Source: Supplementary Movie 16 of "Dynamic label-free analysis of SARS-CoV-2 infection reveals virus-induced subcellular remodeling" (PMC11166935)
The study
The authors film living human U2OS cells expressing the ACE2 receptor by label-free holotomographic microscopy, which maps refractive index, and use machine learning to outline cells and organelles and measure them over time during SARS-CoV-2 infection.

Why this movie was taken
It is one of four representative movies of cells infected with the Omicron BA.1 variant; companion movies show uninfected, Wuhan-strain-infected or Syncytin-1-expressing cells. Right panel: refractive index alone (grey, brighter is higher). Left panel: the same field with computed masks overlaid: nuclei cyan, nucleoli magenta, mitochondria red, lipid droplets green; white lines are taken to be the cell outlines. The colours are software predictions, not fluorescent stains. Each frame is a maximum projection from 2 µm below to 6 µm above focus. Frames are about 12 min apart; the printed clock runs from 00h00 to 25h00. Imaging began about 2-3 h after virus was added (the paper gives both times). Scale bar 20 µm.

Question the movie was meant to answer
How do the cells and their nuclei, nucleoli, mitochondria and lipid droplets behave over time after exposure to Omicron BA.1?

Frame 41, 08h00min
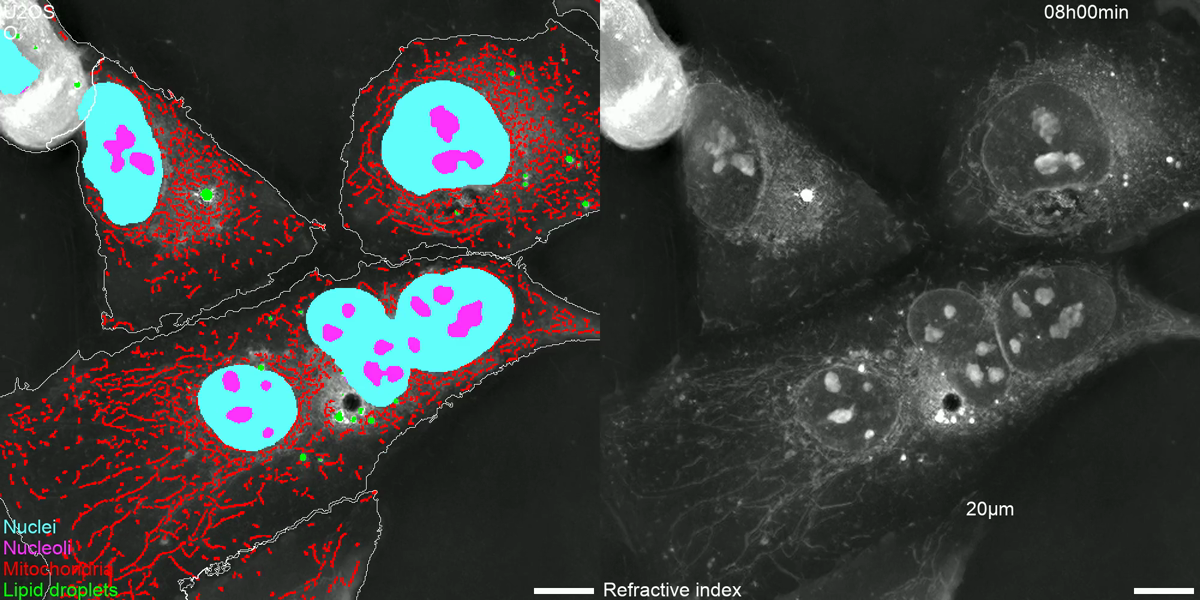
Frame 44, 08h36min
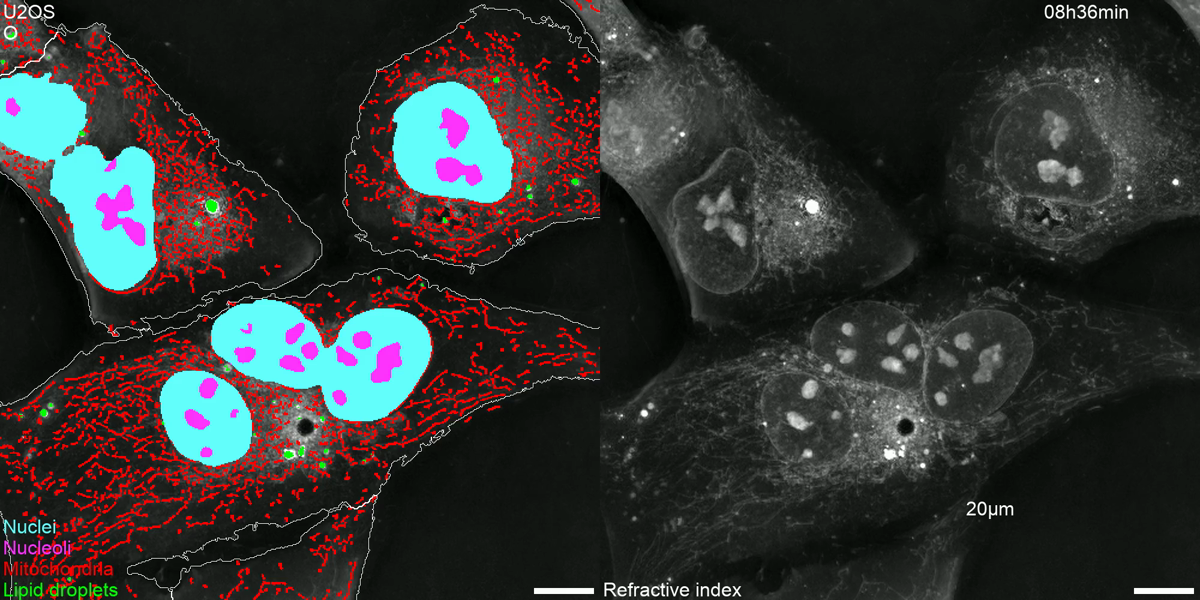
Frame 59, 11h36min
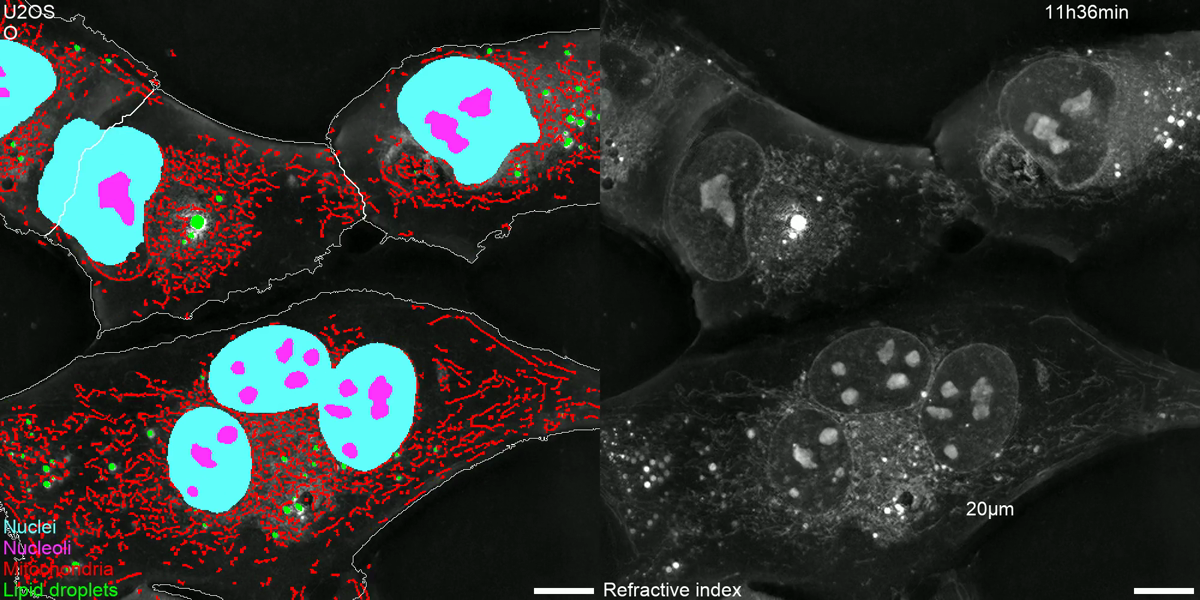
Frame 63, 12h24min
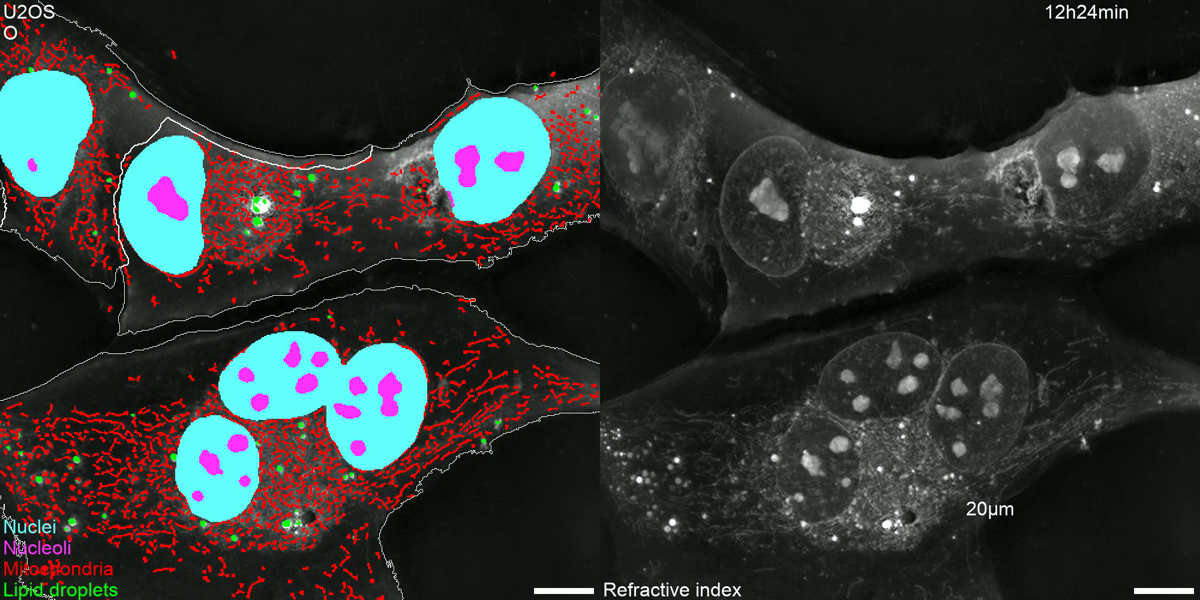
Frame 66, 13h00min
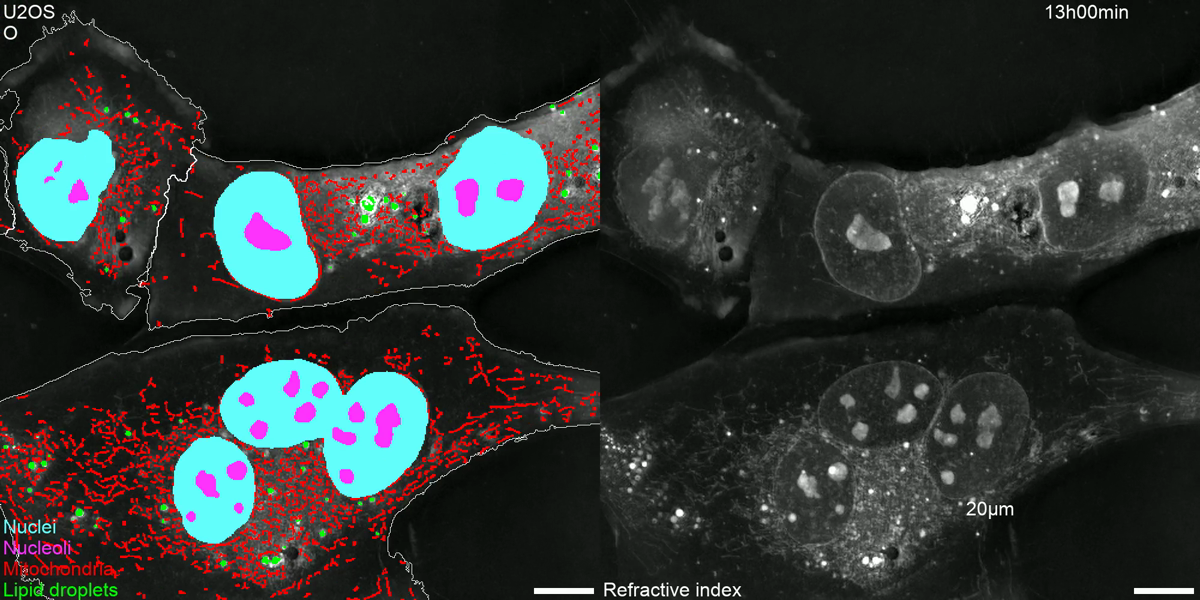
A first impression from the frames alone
The neighbours that resist fusion appear to be the cells that had just divided. Frames show two divisions, at 8h00-8h12 and 9h48-10h12. The probable daughters then touch the syncytium for many hours. Their drawn borders vanish and return repeatedly, and their nuclei are never drawn into the cluster. No cell that joined the syncytium was seen to divide. Established knowledge: spike on one cell should fuse with ACE2 on an uninfected neighbour, so long contact without fusion needs explaining. Inference: dividing cells may be uninfected and low in ACE2 or its co-factors, or recent mitosis may temporarily remodel the surface or cortex so that fusion is disfavoured. Alternatively, infection may arrest the cell cycle in cells that fuse. Few cells are involved and lineage is partly off-field, so this is a hypothesis from a striking coincidence.

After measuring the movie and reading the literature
Recently divided cells can still join giant cells
Two cells that stayed outside a virus-made giant cell had divided, or probably had, hours earlier, but in two other movies at least 4 of 8 newly divided cells did fuse, so division is not a general shield; for the Omicron virus alone the question stays open.

The decisive test comes first: nobody, including this check, has compared fusion per hour of contact between divided and undivided cells within Omicron. I tried to find Omicron daughters that fuse and found none: 0 of 3 followed. What follows therefore rejects a general rule, not every Omicron-specific version.

The first reader noticed that two neighbours staying outside the Omicron syncytium seem to be cells that had just divided. Both divisions are real: one cell rounds at 7h48 and pinches by 8h12, another divides between 9h48 and 10h12. One daughter can be followed continuously. It lies beside the syncytium for about twelve hours, its edge advancing and retracting with a dark seam usually visible. In the last hour its upper arm looks continuous with the syncytium, so late fusion is possible. The lower cell also stays separate, but is almost wholly out of view for over three hours, so its parentage is only probable. Two further daughters are lost off-field. Where the drawn outlines vanish, the refractive index image still shows a seam, so that is a segmentation error.

As a general rule the link fails. In Wuhan Movie 8, at least two of four followed daughters lose their seam and join a nuclear cluster, about five to six and about ten hours after division. In Syncytin-1 Movie 18, at least two of four share a cytoplasm about two hours after division. That is at least four of eight. Two of the eight, one in each movie, stayed out while watched.

Cells not seen to divide can also wait. In Omicron Movies 14 and 15, two such cells lay against syncytia for about eleven to thirteen hours. They were noticed because they were slow, and their earlier history is incomplete. Unlike the filmed daughters, both appeared to fuse in the end, which leaves room for the reader's idea.

The likeliest account is cell-to-cell variation in timing, with weak Omicron fusion and unsteady contacts. This cause is inferred; receptor, spike, infection state and cortex were not measured. Infected cells are reported to arrest while uninfected ones cycle (PMC9539236), so division may mark uninfected cells without explaining why they stay out.

The source passages and Figures 1, 3, 4, 5 and 7 do not discuss it; Figure 1 appears to show the Movie 8 dividing pair without comment. Searches found no direct test.

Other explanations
A. Recent mitosis makes cells unable to fuse, as a general rule. Against: at least 4 of 8 daughters in Movies 8 and 18 fused, about 2-10 h after division. About 3%. A slower-fusion version limited to Omicron: for, 0 of 3 followed daughters fused; against, 2 undivided Omicron cells also took about 11-13 h. About 12%.

B. Division marks uninfected cells because infection arrests the cycle. For: arrest of infected cells in early S or S/G2/M is published (PMC9539236); the resisters keep lobed nucleoli and few large droplets. Against as a full account: uninfected ACE2 cells should still fuse. Untested here. About 50% as a contribution.

C. Low ACE2 or co-factor. Untested; no labels. About 45% as a contribution.

D. Weak Omicron BA.1 fusion and intermittent contact. For: moving lamellae and grooves, slow undivided neighbours, limited BA.1 syncytia stated in PMC9539236. Against: some Omicron cells join within a few hours of meeting. About 55% as a contribution.

E. The cells had fused and borders are misdrawn. Against: RI grooves through frame 118 or later. Possible for the upper-left cell at the very end, about 15%.

B, C and D can act together, so these figures need not add to 100%.

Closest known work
Nearest opened: PMC9539236. FUCCI shows SARS-CoV-2 arrests productively infected cells in early S or S/G2/M, while exposed but uninfected cells cycle normally. Same: links infection and cell cycle. Differs: does not ask whether divided neighbours fuse.

PMC11820142 (opened): IL-1 drives RhoA/ROCK actin bundles at junctions of infected and neighbouring cells, blocking fusion. Same: neighbours resisting fusion. Differs: cytokine-driven; no division history in the passages returned.

Abstract only: PMC10507024 (heparan sulfate, ACE2 clustering and syncytia) and PMC8104966 (ACE2/spike co-culture fusion).

Left as new: only the anecdote that filmed daughters can fuse (at least 4 of 8, Wuhan and Syncytin-1) while 0 of 3 did so in Omicron. Searches found no direct test.

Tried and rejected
Outline connectivity test: leaked to background. Bright-blob mitosis detector: also picks dense or dead cells, so divisions were called by eye. Movie 13 cell that stays round from 8h to 19h and joins a syncytium by 20h30: rejected as a post-mitotic fuser because it keeps a nucleus with nucleoli while round. Search for an Omicron counter-example: Movie 14 division at frames 81-83 gives a daughter near the syncytium, still separate at frame 119, about 9.5 h later, with a visible gap much of the time; division at frames 105-107 leaves too little time; the two-nucleus cell at frames 62-66 that fuses follows a rounded cell at 59-61, but it is not shown to be its product. Early Movie 15 divisions (frames 4-7) could not be followed at 30 min intervals in a crowd. A Movie 15 division at frames 60-63 was too late and unclear.

